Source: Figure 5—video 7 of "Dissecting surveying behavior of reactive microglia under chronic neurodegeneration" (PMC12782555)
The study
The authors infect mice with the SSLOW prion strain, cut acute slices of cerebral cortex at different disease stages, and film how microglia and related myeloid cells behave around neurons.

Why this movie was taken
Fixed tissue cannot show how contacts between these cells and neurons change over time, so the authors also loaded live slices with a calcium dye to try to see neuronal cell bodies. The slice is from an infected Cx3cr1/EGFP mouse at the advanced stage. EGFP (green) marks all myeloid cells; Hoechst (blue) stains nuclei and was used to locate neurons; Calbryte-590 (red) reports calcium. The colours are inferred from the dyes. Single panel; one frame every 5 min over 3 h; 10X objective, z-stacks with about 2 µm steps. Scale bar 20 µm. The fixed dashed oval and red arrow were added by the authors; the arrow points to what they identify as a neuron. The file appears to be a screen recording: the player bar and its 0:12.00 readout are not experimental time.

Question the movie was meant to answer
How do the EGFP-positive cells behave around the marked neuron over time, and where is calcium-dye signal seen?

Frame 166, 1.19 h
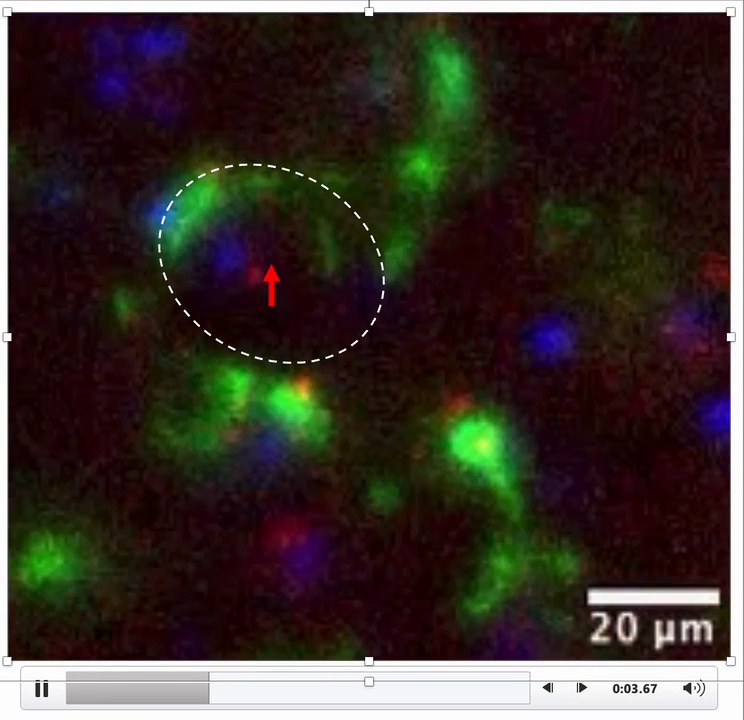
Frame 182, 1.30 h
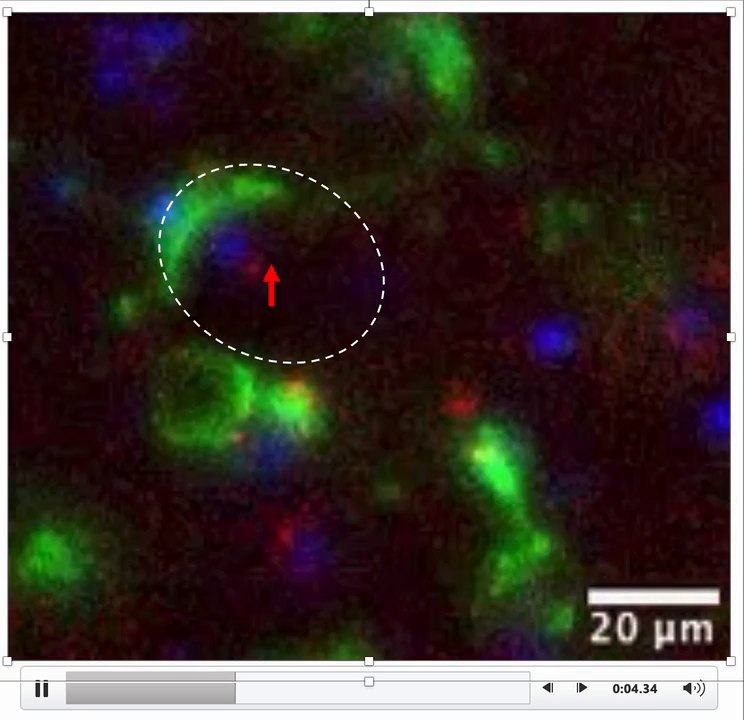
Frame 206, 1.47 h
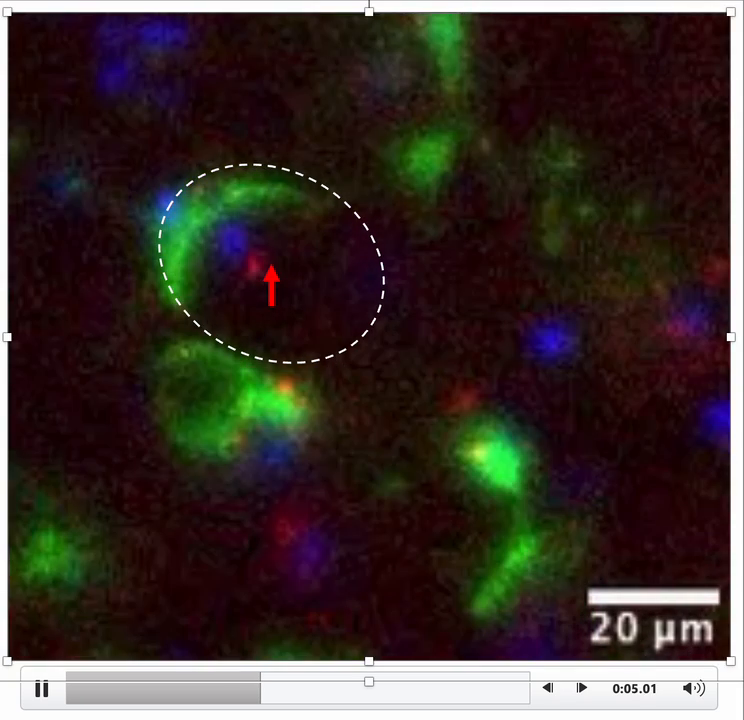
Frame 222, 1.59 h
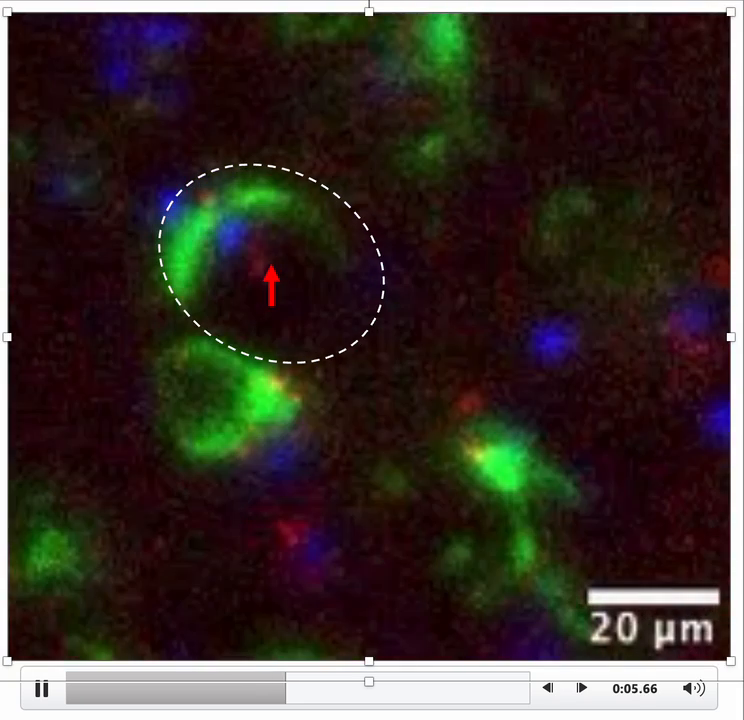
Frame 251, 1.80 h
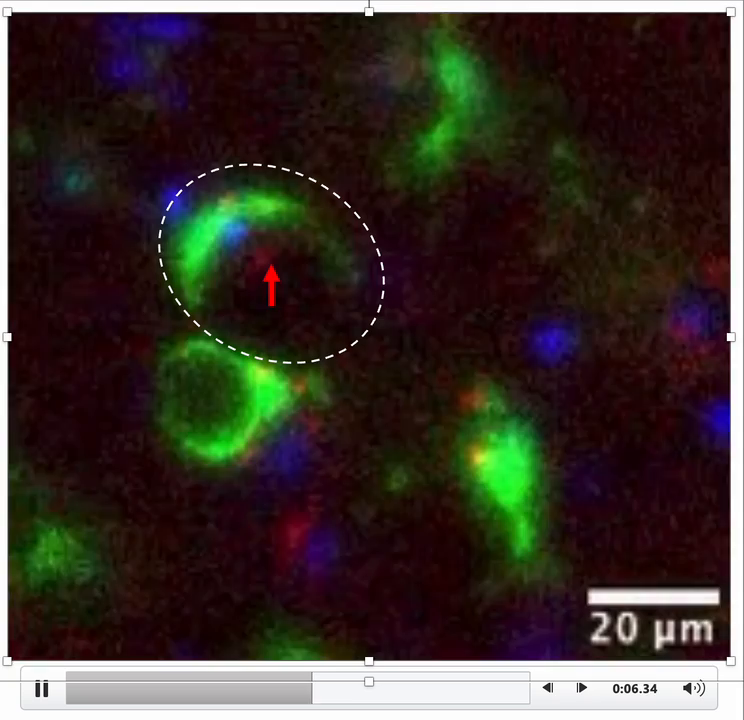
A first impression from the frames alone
The inner nucleus ends at the rim, under the side crescent, while the space between the crescents holds no visible nucleus. Frames: around 1.19 h the inner nucleus lies clear inside the curved EGFP border. By 2.03-3.00 h it lies within or under the side crescent. The round space between the crescents stays similar in size (very roughly 22-25 µm by eye), shifts a few µm away from the side cell's original position, and shows no Hoechst nucleus. The tiny Calbryte spot stays near the upper inner rim. Inference: the nucleus and the enclosed space move relative to each other, so slice drift alone may not explain it. The neuron's nucleus may have become eccentric, the nucleus may belong to the wrapping cell, or the wrapped body may not be the one that owned the nucleus at the start. This decides what is being wrapped.

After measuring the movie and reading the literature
Wrapping cell slides over a nearby nucleus
In one filmed event an immune cell moved over a nucleus that ends at the edge of a wrapped space with no visible nucleus of its own, and the movie cannot show whose nucleus it is or whether it moved inside a neuron.

The test that would decide this, a z-stack with a label for the neuron, is not available, and my attempt to outline the wrapped body before contact failed: the Calbryte channel shows no contrast there at 20-50 min. What follows rests on one event.

Reactive microglia in prion-infected cortex wrap neuronal cell bodies, and Hoechst nuclei are used to say what is wrapped. Here EGFP at the inner nucleus is low for 70 minutes and then rises, while EGFP leaves a second, outer nucleus. The nucleus ends at the rim of a 21-24 um space. From about 100 min that space shows less Hoechst than two dim, out-of-focus nuclei nearby; before that, glow from the inner nucleus makes the comparison unsafe. So the first reader's observation stands.

The reader's inference, that nucleus and space move relative to each other beyond slice drift, is only partly supported. Three surrounding nuclei shift 6.6-7.1 um together between 40 and 180 min; against them the inner nucleus shifts 3-4 um. That exceeds their scatter, but other nuclei depart from smooth deformation by 1-8 um, and the nucleus comes into focus at the same time. The crescent moves more: its centroid closes from 12.7 to 1.8 um between 40 and 100 min, before sliding 5-8 um away again and returning at the end. If the body drifted with its neighbours, the nucleus was already at 0.81-0.87 radii before contact and ended at about 1.1. So it was probably off-centre first, but a change of about 3 um remains unexplained. The Calbryte spot also moves upward relative to the neighbours, which fits a whole-cell or depth shift better than a nucleus moving inside a cell.

Whose nucleus it is remains open: the neuron's, a satellite cell's, or, less likely, the wrapping cell's. A vacuole or remnant is not excluded as the wrapped object.

Elsewhere, a similar empty, crescent-lined space appears in 1 of 4 testable movies, or 1 of 8 marked events, judged by eye. Most marked events show a nucleus inside, so emptiness is not typical.

The source paper reports the envelopment and admits that neurons were hard to see with Calbryte; the passages I found do not discuss nuclear position, though Figure 5c shows an off-centre nucleus. Cup-shaped microglia with nuclei close to neuronal nuclei are already published in fixed tissue. The remaining value is a caution: in this event a Hoechst spot near a crescent does not identify the wrapped cell.

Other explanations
Motion: 
1) True displacement of the nucleus inside a wrapped neuron (about 0.15). For: 3-4 um residual toward the rim while the crescent arrives; relative radius up by about 0.3. Against: other nuclei show leave-one-out deviations of about 1-8 um; it coincides with the focus change; the spot moves the same way, suggesting a whole region or cell moved. 
2) The whole cell holding nucleus and spot shifts 3-5 um relative to neighbours, or an oblique depth change mimics it (about 0.3). For: spot and nucleus move alike, sharpening. Against: spot partly masked, offset varies by about 3 um. 
3) Rigid drift alone: rejected, since lateral drift cannot transfer EGFP from one nucleus to another. 
Identity (separate question, not summed with the above): 
4) Satellite or other nucleus, neuron's own nucleus out of plane or dim (about 0.4). For: small bright spot (FWHM 4-5 um in focus), similar outer nucleus beside it. Against: enclosed nuclei are visible in 3 other movies. 
5) Eccentric nucleus of the wrapped neuron (about 0.3). For: authors' reading of a neuron here; Fig 5c shows a nucleus at the edge of a hollow. Against: no neuronal label. 
6) Wrapping cell's own nucleus (about 0.15). For: fixed Iba1 cups carry their own nucleus. Against: almost no EGFP on it for 70 min. But most EGFP bodies show no nucleus at my threshold, so this is not decisive. 
7) Space is a vacuole, remnant or vessel, so the nucleus belongs to none of the wrapped object (about 0.15). For: no nucleus, darker Calbryte inside late (26 vs 33-34). Against: an unloaded neuron would look the same.

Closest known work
Nearest opened: PMC11601909 (passages, not its figures): fixed prion-infected mouse brain, neurons encircled by cup-shaped microglial somas, nuclei of the two cells close together and marked separately. Same: cup with an adjoining nucleus. Differs: fixed, neuron-labelled, so ownership is known; no time course. What is left as new: one live example in which EGFP passes from one nucleus to another while the enclosed plane shows no nucleus. PMC12782555 (source, opened): envelopment live, nuclear position not discussed in the passages found. PMC13365027 (opened): mobile microglia in aged slices, no increase in envelopment, nothing on nuclear position in the passages. PMC1079867 (abstract in search, not opened): nuclear eccentricity after axotomy in motor neurons. PMC12157537 (not opened): preprint of the source.

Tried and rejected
Global affine registration: leave-one-out residuals about 1-8 um, too loose to judge 3-4 um; local references used instead, one of them poorly fitted. Circle fits before 90 min discarded. Calbryte darkness as an outline of the body: no contrast at 20-50 min, weak dip in the drift-following frame from about 65 min, clear only from about 140 min. EGFP bleed into blue: slope about 0.14, subtracted. Own-nucleus test for EGFP bodies: 0-1 positive of 4-6 bodies per time point in this movie, 5 of 12 in Fig 5-video 4, so missing nuclei in EGFP bodies are uninformative. My earlier wording that the spot travels rigidly with the nucleus was too strong and is narrowed. Not run: tracking in other movies, uninfected control.

